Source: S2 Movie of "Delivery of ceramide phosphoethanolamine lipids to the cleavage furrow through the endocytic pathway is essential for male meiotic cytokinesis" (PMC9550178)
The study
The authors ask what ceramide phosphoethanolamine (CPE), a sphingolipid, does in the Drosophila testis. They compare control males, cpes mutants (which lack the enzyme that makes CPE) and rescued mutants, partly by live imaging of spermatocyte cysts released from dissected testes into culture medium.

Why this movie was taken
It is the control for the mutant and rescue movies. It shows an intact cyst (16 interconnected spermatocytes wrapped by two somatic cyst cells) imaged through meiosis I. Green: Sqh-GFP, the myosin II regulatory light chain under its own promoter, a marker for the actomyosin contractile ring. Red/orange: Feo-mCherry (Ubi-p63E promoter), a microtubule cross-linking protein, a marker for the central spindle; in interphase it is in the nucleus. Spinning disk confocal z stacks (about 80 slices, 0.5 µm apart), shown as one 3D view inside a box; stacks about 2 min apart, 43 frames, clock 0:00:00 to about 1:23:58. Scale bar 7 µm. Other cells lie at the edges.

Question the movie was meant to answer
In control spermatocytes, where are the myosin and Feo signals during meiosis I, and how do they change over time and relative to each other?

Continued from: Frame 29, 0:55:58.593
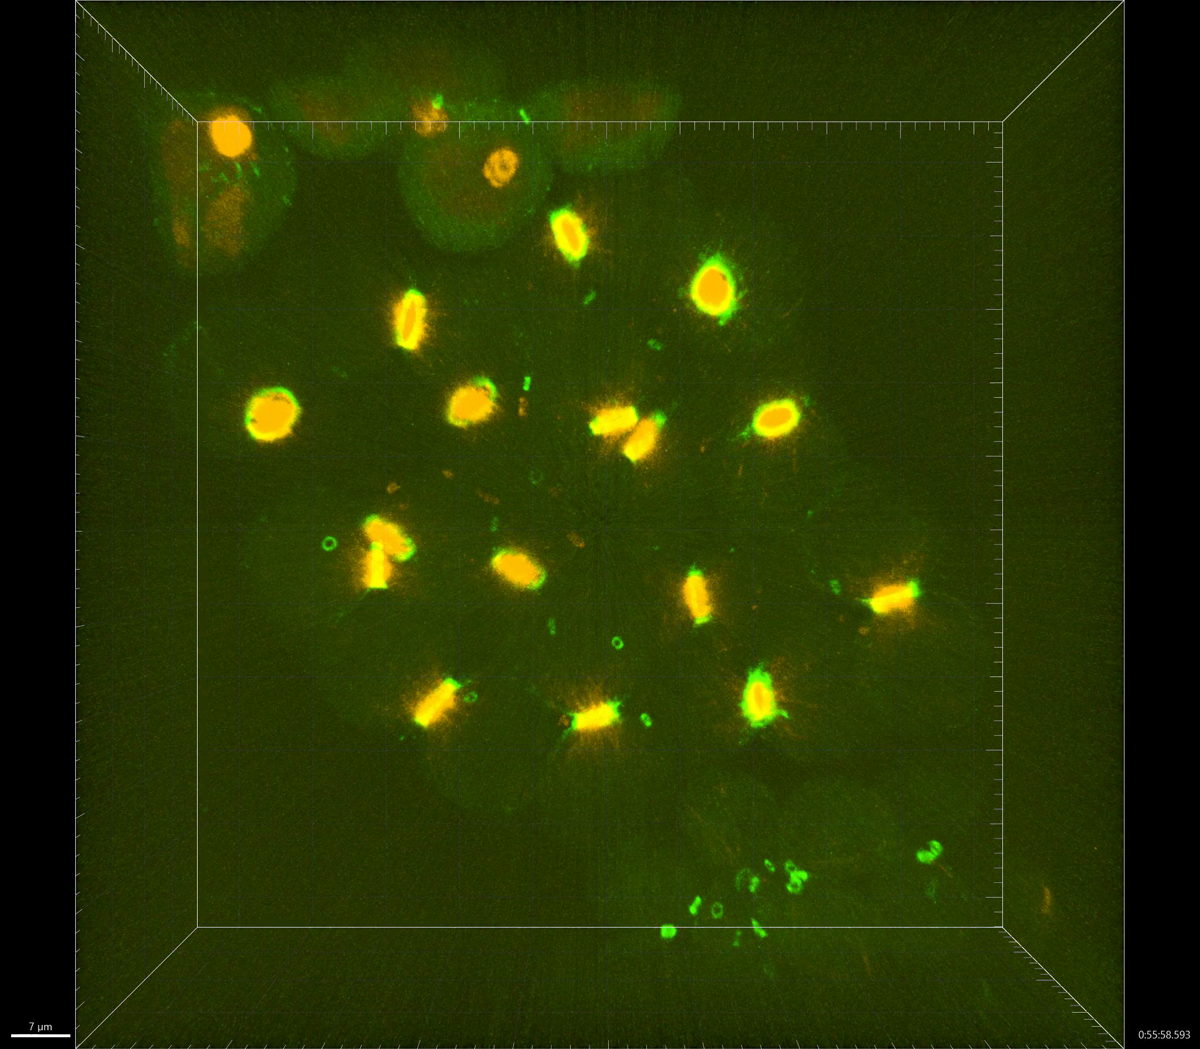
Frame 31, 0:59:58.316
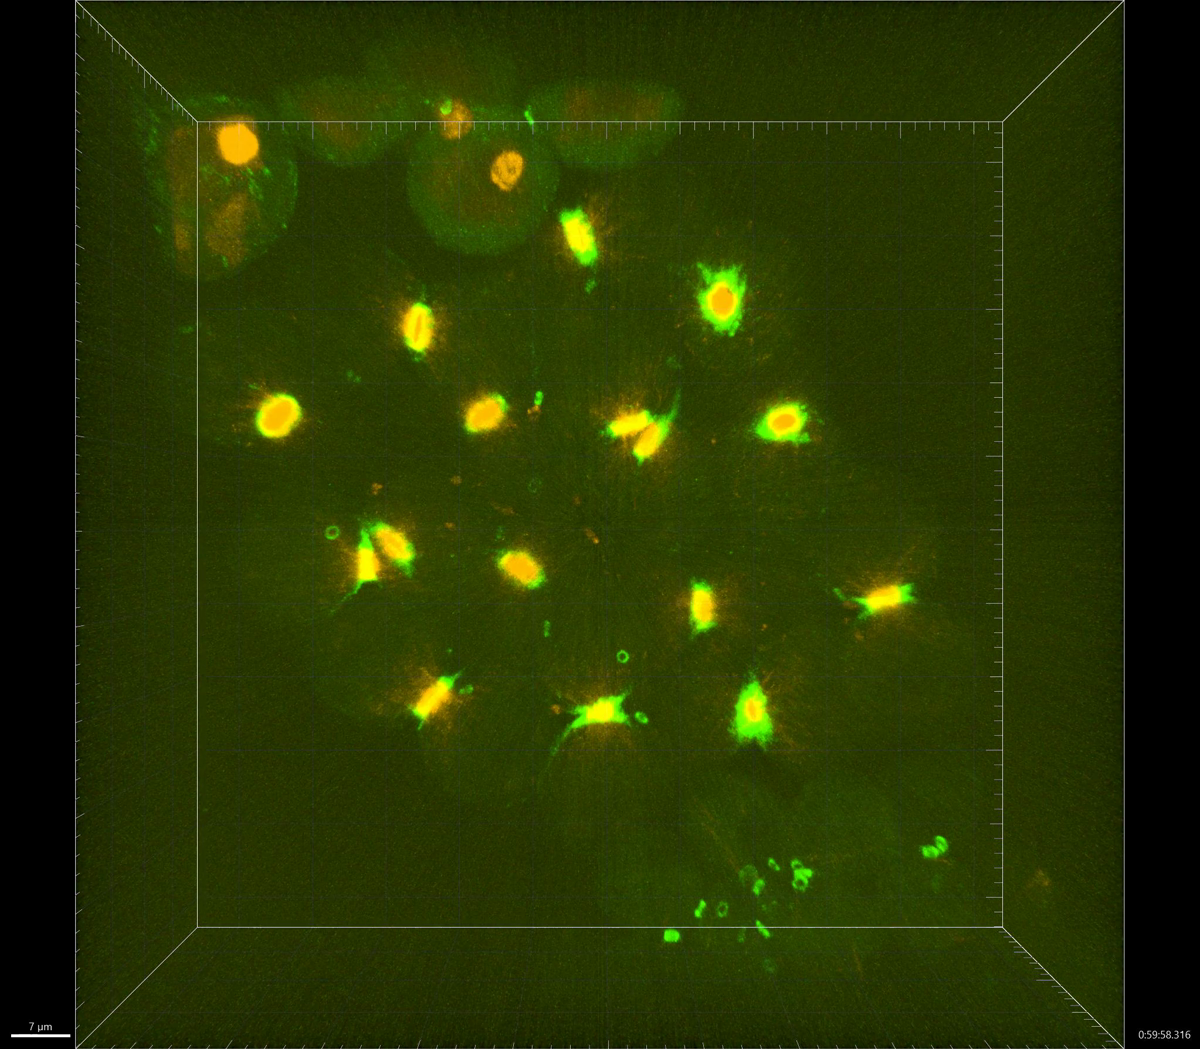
The advanced cells keep closing their central spindles, but their myosin II no longer stays as a compact rim. In the leader and the largest advanced ring, the Feo core shrinks by roughly a fifth to a quarter, while the myosin's outer boundary hardly moves, so a broad, spiky collar builds up between them. Several side-on sisters now do the same: their short spurs lengthen within about two minutes into tapering strands, up to several micrometres long, running outward from the ring edge. This strengthens the idea that tightening rings leave or shed myosin along the ingressed furrow membrane, although fresh recruitment to membrane folds could look similar.

The timing follows each cell's progress. The farthest cell narrows by about 15%, to 5–5.5 µm, with a thin, smooth rim and no tufts, and the late oval cell's myosin crescent has drawn in against its Feo. The old ring canals stay compact and sprout no strands, so the spreading is confined to closing rings.

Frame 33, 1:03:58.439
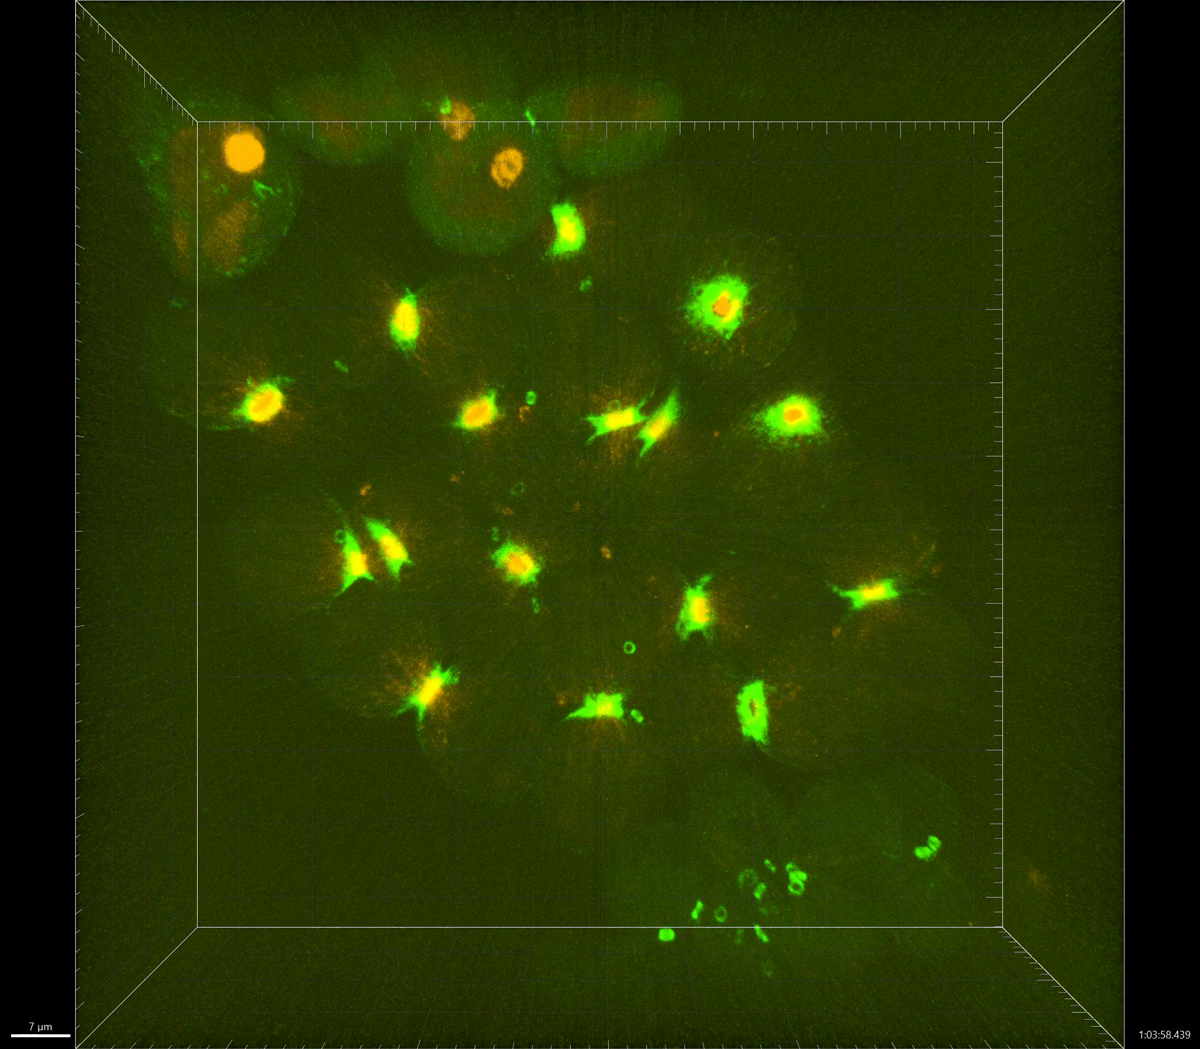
The leader has reached a new stage: it loses most of its Feo from the equator but keeps its myosin II. A small Feo core was still present two minutes earlier; now a ragged, oval myosin ring surrounds a nearly empty centre. The sister closest to the interphase cells also dims in Feo, while most others stay bright, so bleaching is unlikely. The central spindle there is probably disassembling, or Feo is coming off its microtubules. The leader's myosin ring does not collapse or disperse with it, as expected if it is becoming a stable ring canal, though it is not yet a smooth one.

Elsewhere, Feo cores keep shrinking as myosin spreads. The largest advanced ring now has a broad, spiky collar around a core about 3 µm wide, and a central sister goes from nearly smooth to ragged within four minutes. Even the farthest cell sprouts its first spurs, so myosin spreading follows each cell's own progress through closure. Old ring canals are unchanged.

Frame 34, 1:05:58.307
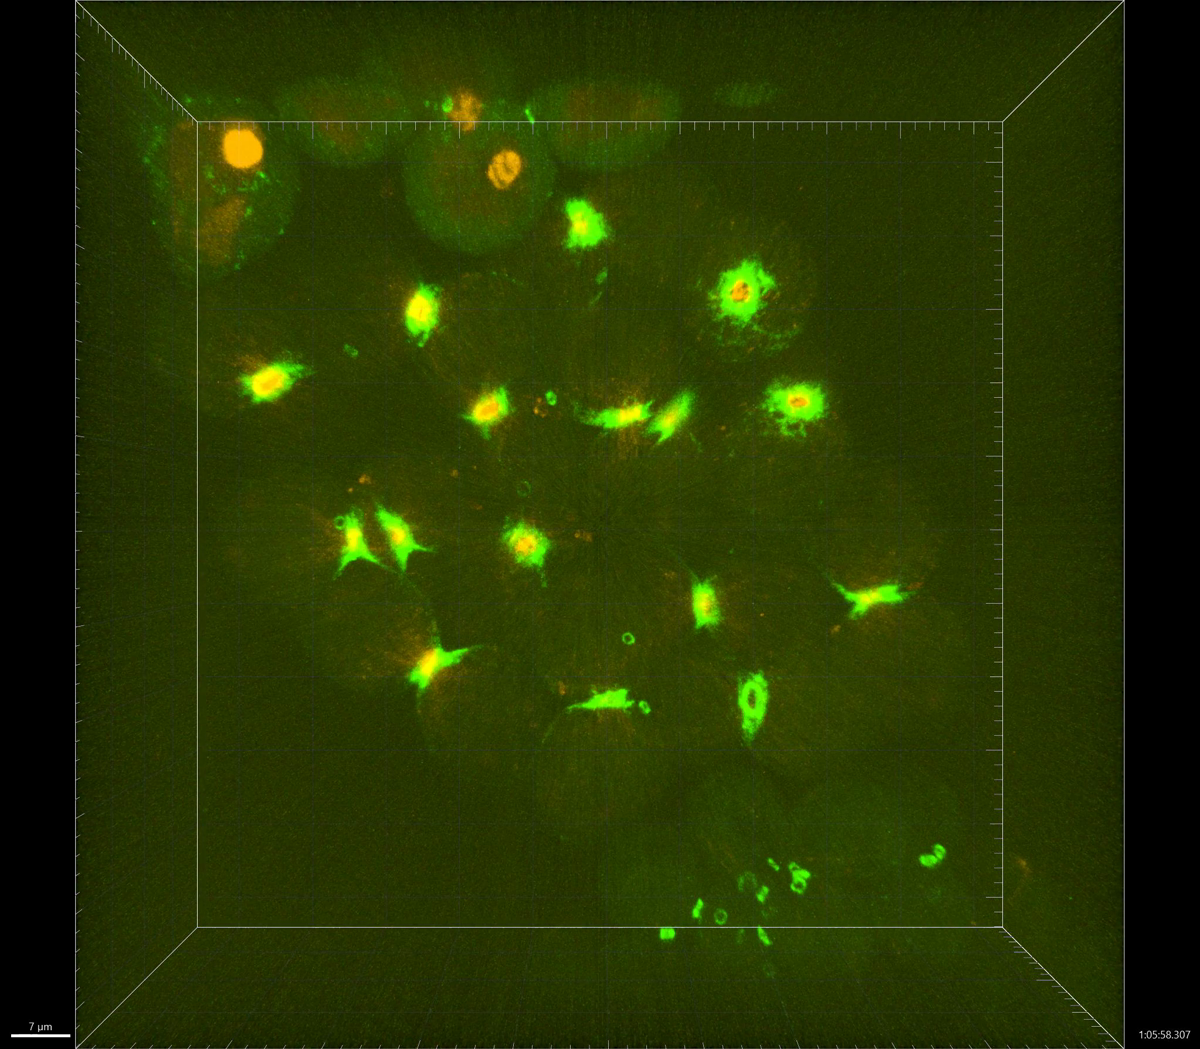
Feo loss is spreading beyond the leader. The side-on sister beside it, still with a bright Feo core two minutes ago, now keeps only a trace inside its myosin II bar, and the sister closest to the interphase cells dims further. Late cells stay bright, so the central spindle probably disassembles on each cell's own schedule, roughly in the order of anaphase entry.

The leader's myosin ring becomes better defined around a clear, oval lumen instead of collapsing, strengthening the view that it is maturing into a ring canal. In the largest advanced ring and a neighbouring face-on sister, the Feo core thins at its centre, perhaps an early step towards that opening.

Myosin also spreads farther: strands lengthen, curve along apparent cell boundaries, and form a loose, detached network several micrometres from the largest advanced ring. This fits myosin on the furrow membrane and adjoining cortex, but renewed cortical recruitment could contribute alongside shedding. The old ring canals remain compact.

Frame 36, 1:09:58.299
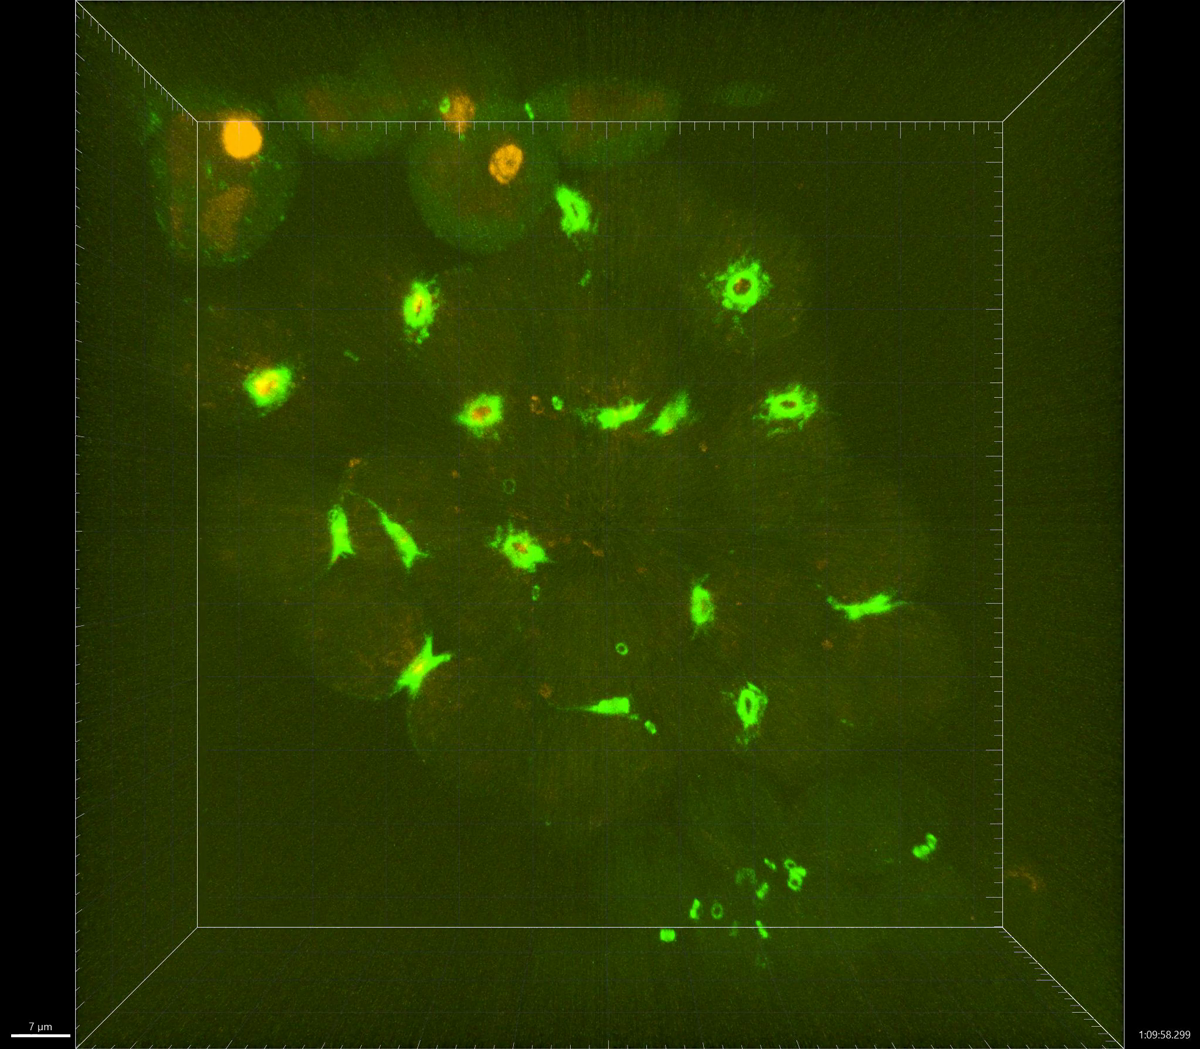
Central-spindle disassembly, or release of Feo from it, now sweeps through most of the cyst. The face-on sister beside the largest advanced ring goes from a dim Feo core to a nearly empty centre in four minutes. The largest ring keeps only a weak, mottled remnant, and most side-on sisters lose much of their Feo and its fringing fibres. Feo stays brightest in the farthest cell, while neighbouring interphase nuclei remain bright, so bleaching is an unlikely cause.

Myosin II stays behind as Feo leaves. The sister closest to the interphase cells now has a slit-like gap inside its myosin, and the largest ring's inner rim is sharper. The leader's ring becomes shorter but keeps its gap. These rings are probably stabilising as new ring canals, although a Feo-free centre alone does not prove an open channel.

The loose myosin network near the largest ring has mostly dispersed, and several side-on strands have shortened, but not all: in one of the paired late-flank sisters, a strand still lengthens along an apparent cell boundary. Spreading and clearing therefore overlap, each cell on its own schedule. Where clearing has begun, the spread-out pool looks transient, unlike myosin in the rings and old canals.

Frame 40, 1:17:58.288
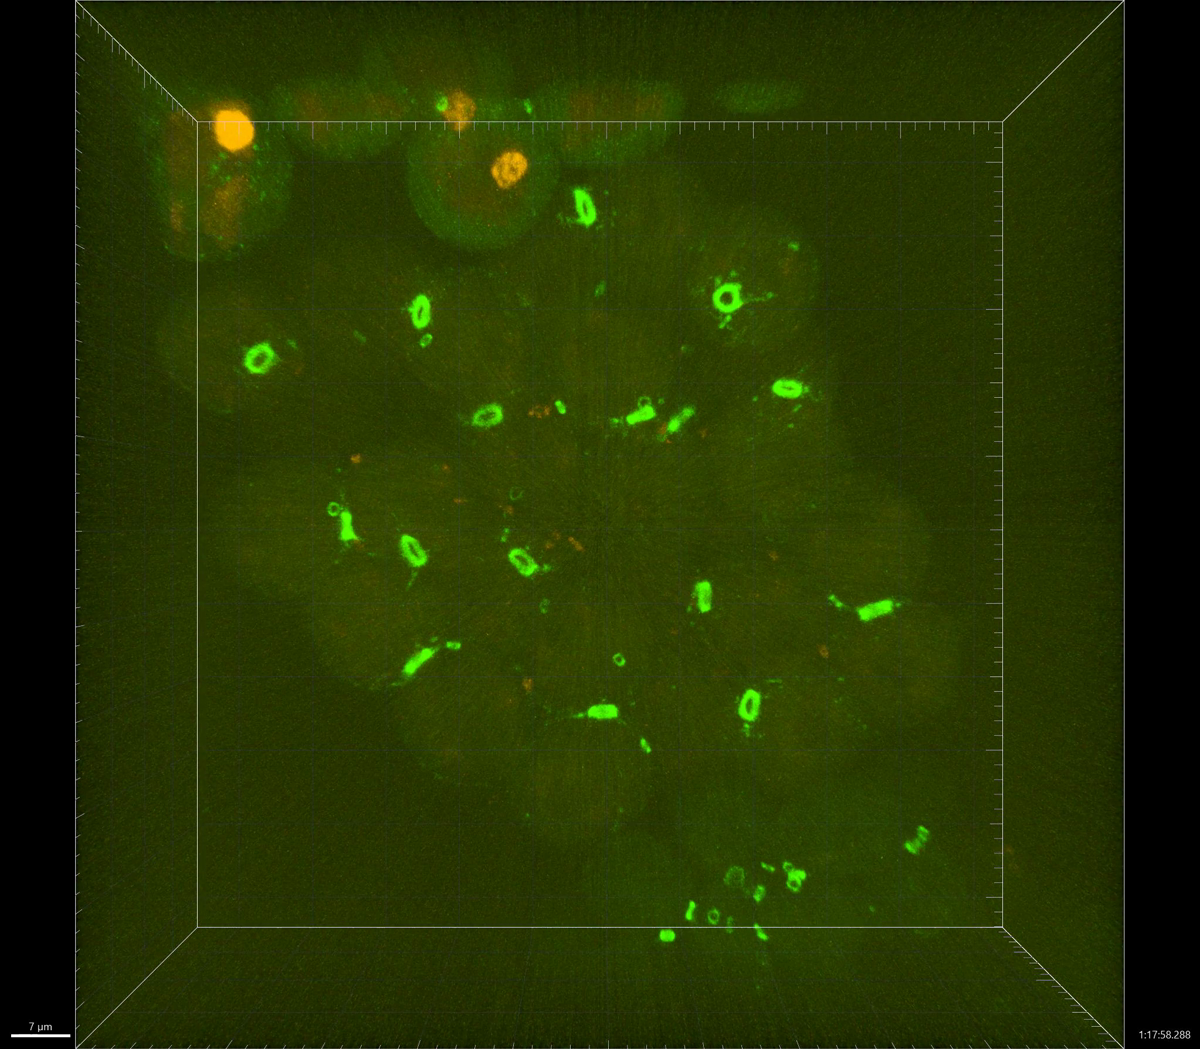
The spermatocytes finish converting contractile rings into what are almost certainly new ring canals. Feo leaves the remaining equators within about six minutes. The farthest cell goes last, bright at first and nearly empty by the end, so it completed the same programme late. Neighbouring interphase nuclei stay bright, so the loss is probably real central-spindle disassembly or Feo release. Feo does not visibly reaccumulate in daughter nuclei, perhaps because only a brief interval precedes meiosis II.

Myosin II separates into two fates. The spiky collars and strands clear, leaving scattered specks and short tails, while the inner rims become smooth rings or short bars. In the last four minutes these change little in size, and face-on rings keep open centres at about 3–4 µm across, over twice the width of the old canals. Constriction has therefore stopped short of closure, as expected for incomplete cytokinesis, although cytoplasmic exchange is not tested here. As the collars clear, old canals stand out beside several new rings, probably having been partly hidden.

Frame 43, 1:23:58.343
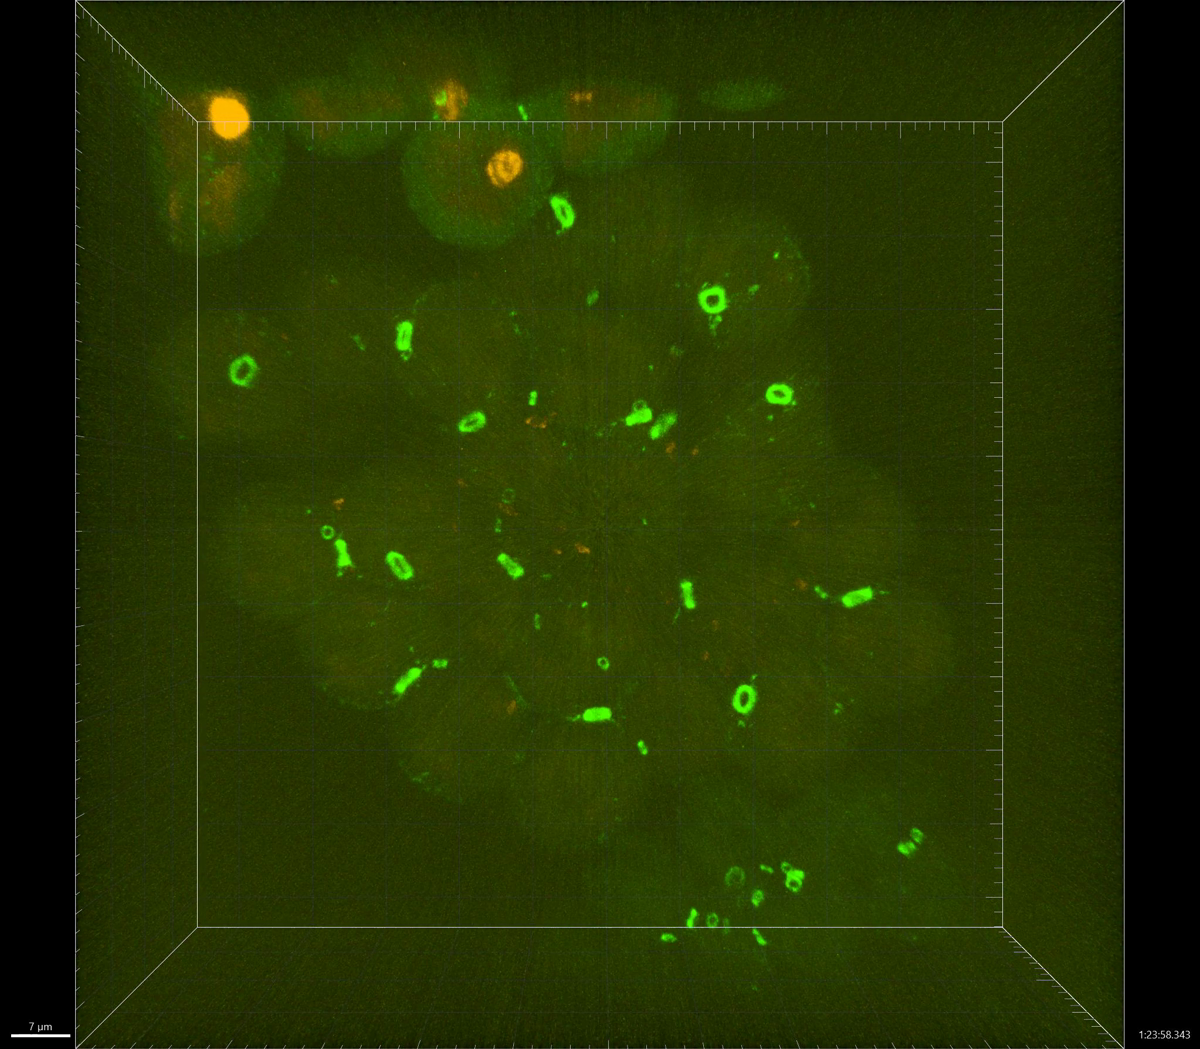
The cyst has settled: it holds sixteen new myosin II rings, one for each original spermatocyte, and over six minutes none widens, collapses or closes. Face-on rings stay about 3–4 µm across and become smoother as their last tufts clear. Two rings lose their visible opening but keep their length, so they have probably turned edge-on rather than shut. Every furrow therefore seems to have been stably arrested as a likely ring canal, as expected for control cells with CPE, and the smaller mitotic canals persist beside them.

Feo does not return to the equators or visibly to daughter nuclei, leaving only small clusters, perhaps spindle remnants. No new bundles form, so meiosis II has not visibly begun. Faint, dotted myosin arcs now trace a few daughter-cell boundaries, possibly an early return of the cortical pool, though they could be leftover furrow material.

Across the movie, Feo bundles precede equatorial myosin, the two constrict together, and Feo then leaves while ring myosin stays.

